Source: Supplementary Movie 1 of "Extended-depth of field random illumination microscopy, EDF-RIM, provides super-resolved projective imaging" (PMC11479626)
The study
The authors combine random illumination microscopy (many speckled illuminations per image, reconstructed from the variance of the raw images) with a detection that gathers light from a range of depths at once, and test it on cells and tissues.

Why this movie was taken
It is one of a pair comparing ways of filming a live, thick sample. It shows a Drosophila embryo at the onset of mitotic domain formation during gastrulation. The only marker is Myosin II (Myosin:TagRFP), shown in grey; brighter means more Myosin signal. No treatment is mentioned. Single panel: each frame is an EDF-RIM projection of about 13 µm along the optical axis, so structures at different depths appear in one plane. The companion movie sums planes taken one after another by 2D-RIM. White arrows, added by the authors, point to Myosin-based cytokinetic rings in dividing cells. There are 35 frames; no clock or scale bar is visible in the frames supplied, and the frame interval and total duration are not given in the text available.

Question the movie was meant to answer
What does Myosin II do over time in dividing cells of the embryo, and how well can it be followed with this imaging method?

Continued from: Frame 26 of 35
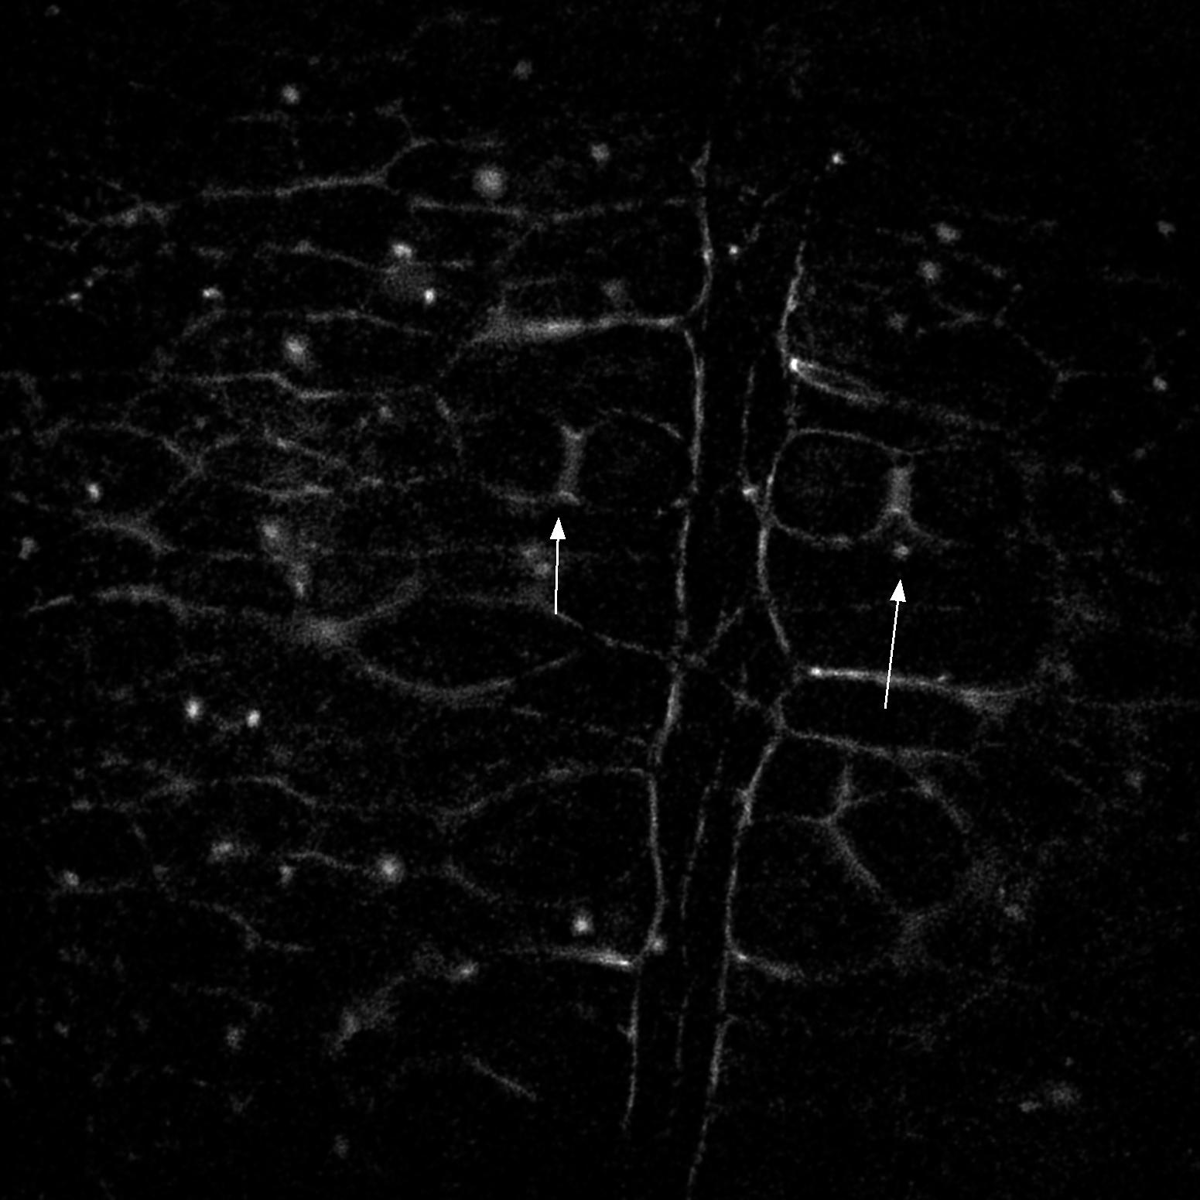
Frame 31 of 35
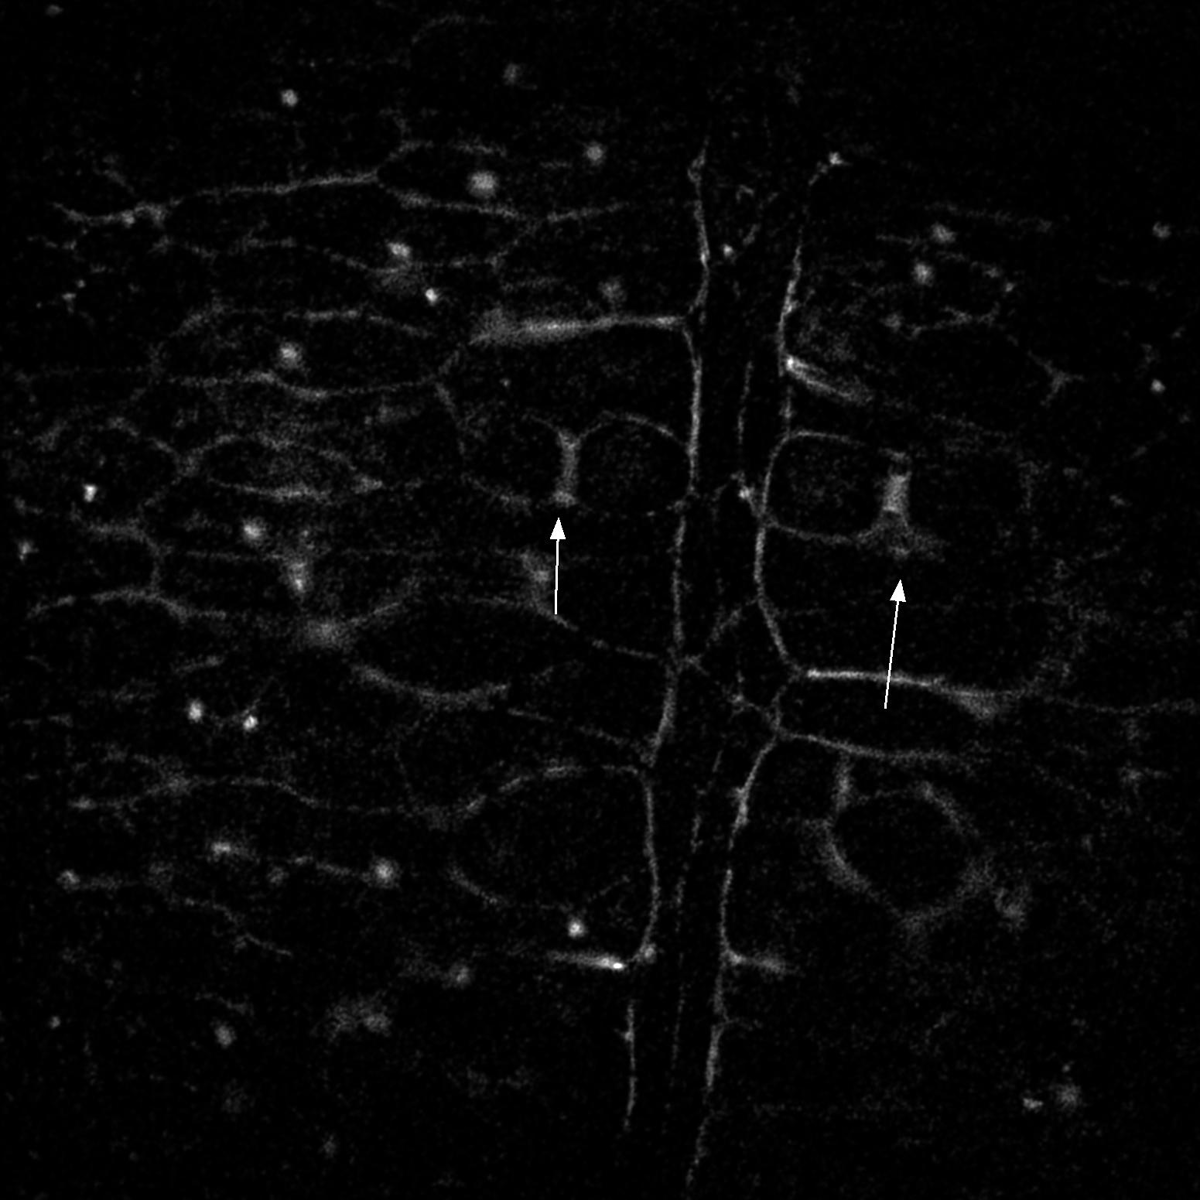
The right-hand ring continues to close, its bright band shortening by about a quarter, mostly from the far end, which now lies well inside the outer membrane. Myosin grows brighter within the band, as expected if the filament network compacts while it contracts, although recruitment would look the same. The chevron on the arrow side is changing too: its space fills with diffuse Myosin and the compact focus fades into that haze. It may be cortex or adhesion belonging to the neighbour, or may simply have left the sampled depth.

The ring above the left arrow shortens by about a tenth, entirely from its far edge, while the arrow-side edge holds still. Its forked far end remains joined to the two daughter cortices, so this ring is still coupled there. Neither ring has become a midbody.

The cell farther along the right-hand cable is now clearly rounding: the oblique border bows outward toward the cable, and Myosin outlines nearly the whole contour. This suggests rising cortical tension, probably mitotic rounding, although re-rounding of a daughter is also possible without a chromosome marker. Its partner beside the cable has lost the Myosin along its curved outer edge except for a stub at the cable, and the cable stretch bordering that cell is becoming beaded. Elsewhere the cables remain continuous.

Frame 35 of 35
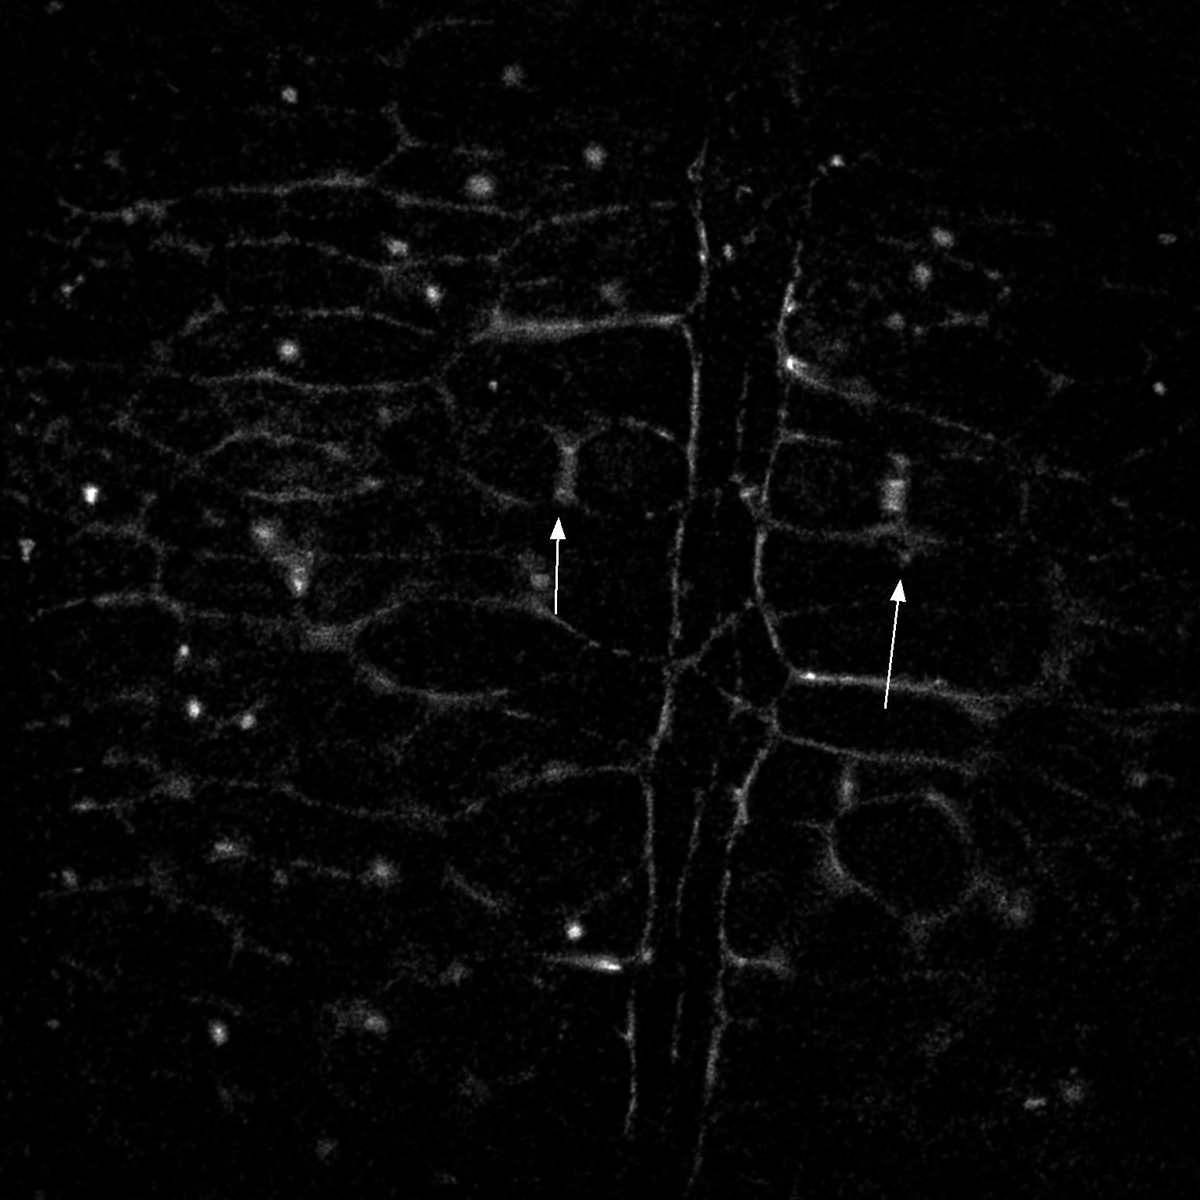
The two marked divisions end still in late furrow ingression, with no ring closed to a midbody. The right-hand ring has closed to about a fifth of its starting span, and its Myosin forms a short block, the brightest it has been. It now stands clear of the outer membrane on both sides: on the arrow side the chevron has relaxed into a nearly flat cortical line with a gap before the ring. This fits the neighbours' membranes withdrawing and the daughters beginning to make a contact of their own, as described for other epithelial divisions (PMC7125961), but no membrane or cadherin marker confirms it. Above the left arrow, the ring shortens by another fifth, to about a third of its starting span, with both ends moving in; its forked far end shows it is still joined to the membrane.

The cell farther along the right-hand cable bows out further without an equatorial band. This fits a cell held before anaphase, but does not exclude a re-rounded daughter. The cable next to its partner has dimmed to roughly 60% of its earlier Myosin, whereas stretches beside the two marked divisions hold theirs, so the loss is local; disassembly or a change in depth could cause it. On the opposite side, two lateral Myosin foci are still joined by a faint haze and the lower one has brightened; whether they belong to one division is unclear.

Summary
In this gastrulating epithelium, Myosin II holds tension at cell junctions and builds the ring that divides each mitotic cell. Frame interval is not given, so times are frame numbers. At frame 1, Myosin mainly outlined borders and formed two cables, probably flanking the ventral midline; it had also begun to thicken at the equator of the cell beside the right-hand cable. That cell was furrowing by frame 6, and a band linked its two edge patches by frame 11. The cell above the left arrow followed, furrowing clearly by frame 16 and gaining a well-defined band by frame 21. Both rings kept closing to frame 35, covering less distance per frame as they shrank, and ended at about a fifth (right) and a third (left) of their starting spans, without a midbody. The right ring drew away from the outer membrane, first on its far side (frames 21 to 26), then on the arrow side (by about frame 33). From about frame 26, another cell near the right-hand cable rounded, with Myosin around nearly its whole contour. The cables kept their positions, though one stretch near that cell dimmed.

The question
The movie answers partly. Myosin gathers at the equator, forms a band across the cell, and becomes denser there while the furrow ingresses (frames 6 to 35 on the right, 11 to 35 on the left). Ring completion, midbody formation and abscission are not seen, and without a chromosome marker mitotic phase is inferred. As an imaging test, the two rings and the surrounding junctions can be followed together through all 35 frames, and ring closure is smooth from frame to frame. The companion 2D-RIM movie has only six frames of a different field, and the authors report more than ten times fewer measurement points with it; a published commentary also describes its ring tracking as bumpy (PMC11693749). The fields differ, so the two movies do not compare the same division. Projection merges about 13 µm of depth, so closure along that axis, and the origin of many puncta, stay hidden.

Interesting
Both marked cells divide with their rings roughly parallel to the midline cables, placing one daughter beside the cable (frames 6 to 35). Ectoderm cells next to this boundary are known to divide with spindles perpendicular to it (PMC12951602), and at other embryonic boundaries cable tension orients the spindle (PMC6302072). The orientation here is clear; its cause is not tested. Label spindles and cut the cables by laser.

The right ring closes mainly from the arrow side until about frame 16, then at least as much from the far side as it parts from the membrane there. The left ring later closes mainly from its far edge (frames 26 to 31). Uneven release from neighbours could explain both, since adherens junctions disengage at the furrow in other epithelial divisions (PMC7125961). I am confident of the gap, less of the cause, because signals at different depths could mimic it. Use volumetric imaging with E-cadherin and a membrane marker, then ablate junctions on one side.

The unmarked cell rounds with Myosin along its contour but no equatorial band (frames 26 to 35), while its partner beside the cable loses cortical Myosin and the adjoining cable dims. It may be entering mitosis, or be a re-rounded daughter. Rounding is clear; phase is a guess. Add a histone marker and follow it longer.

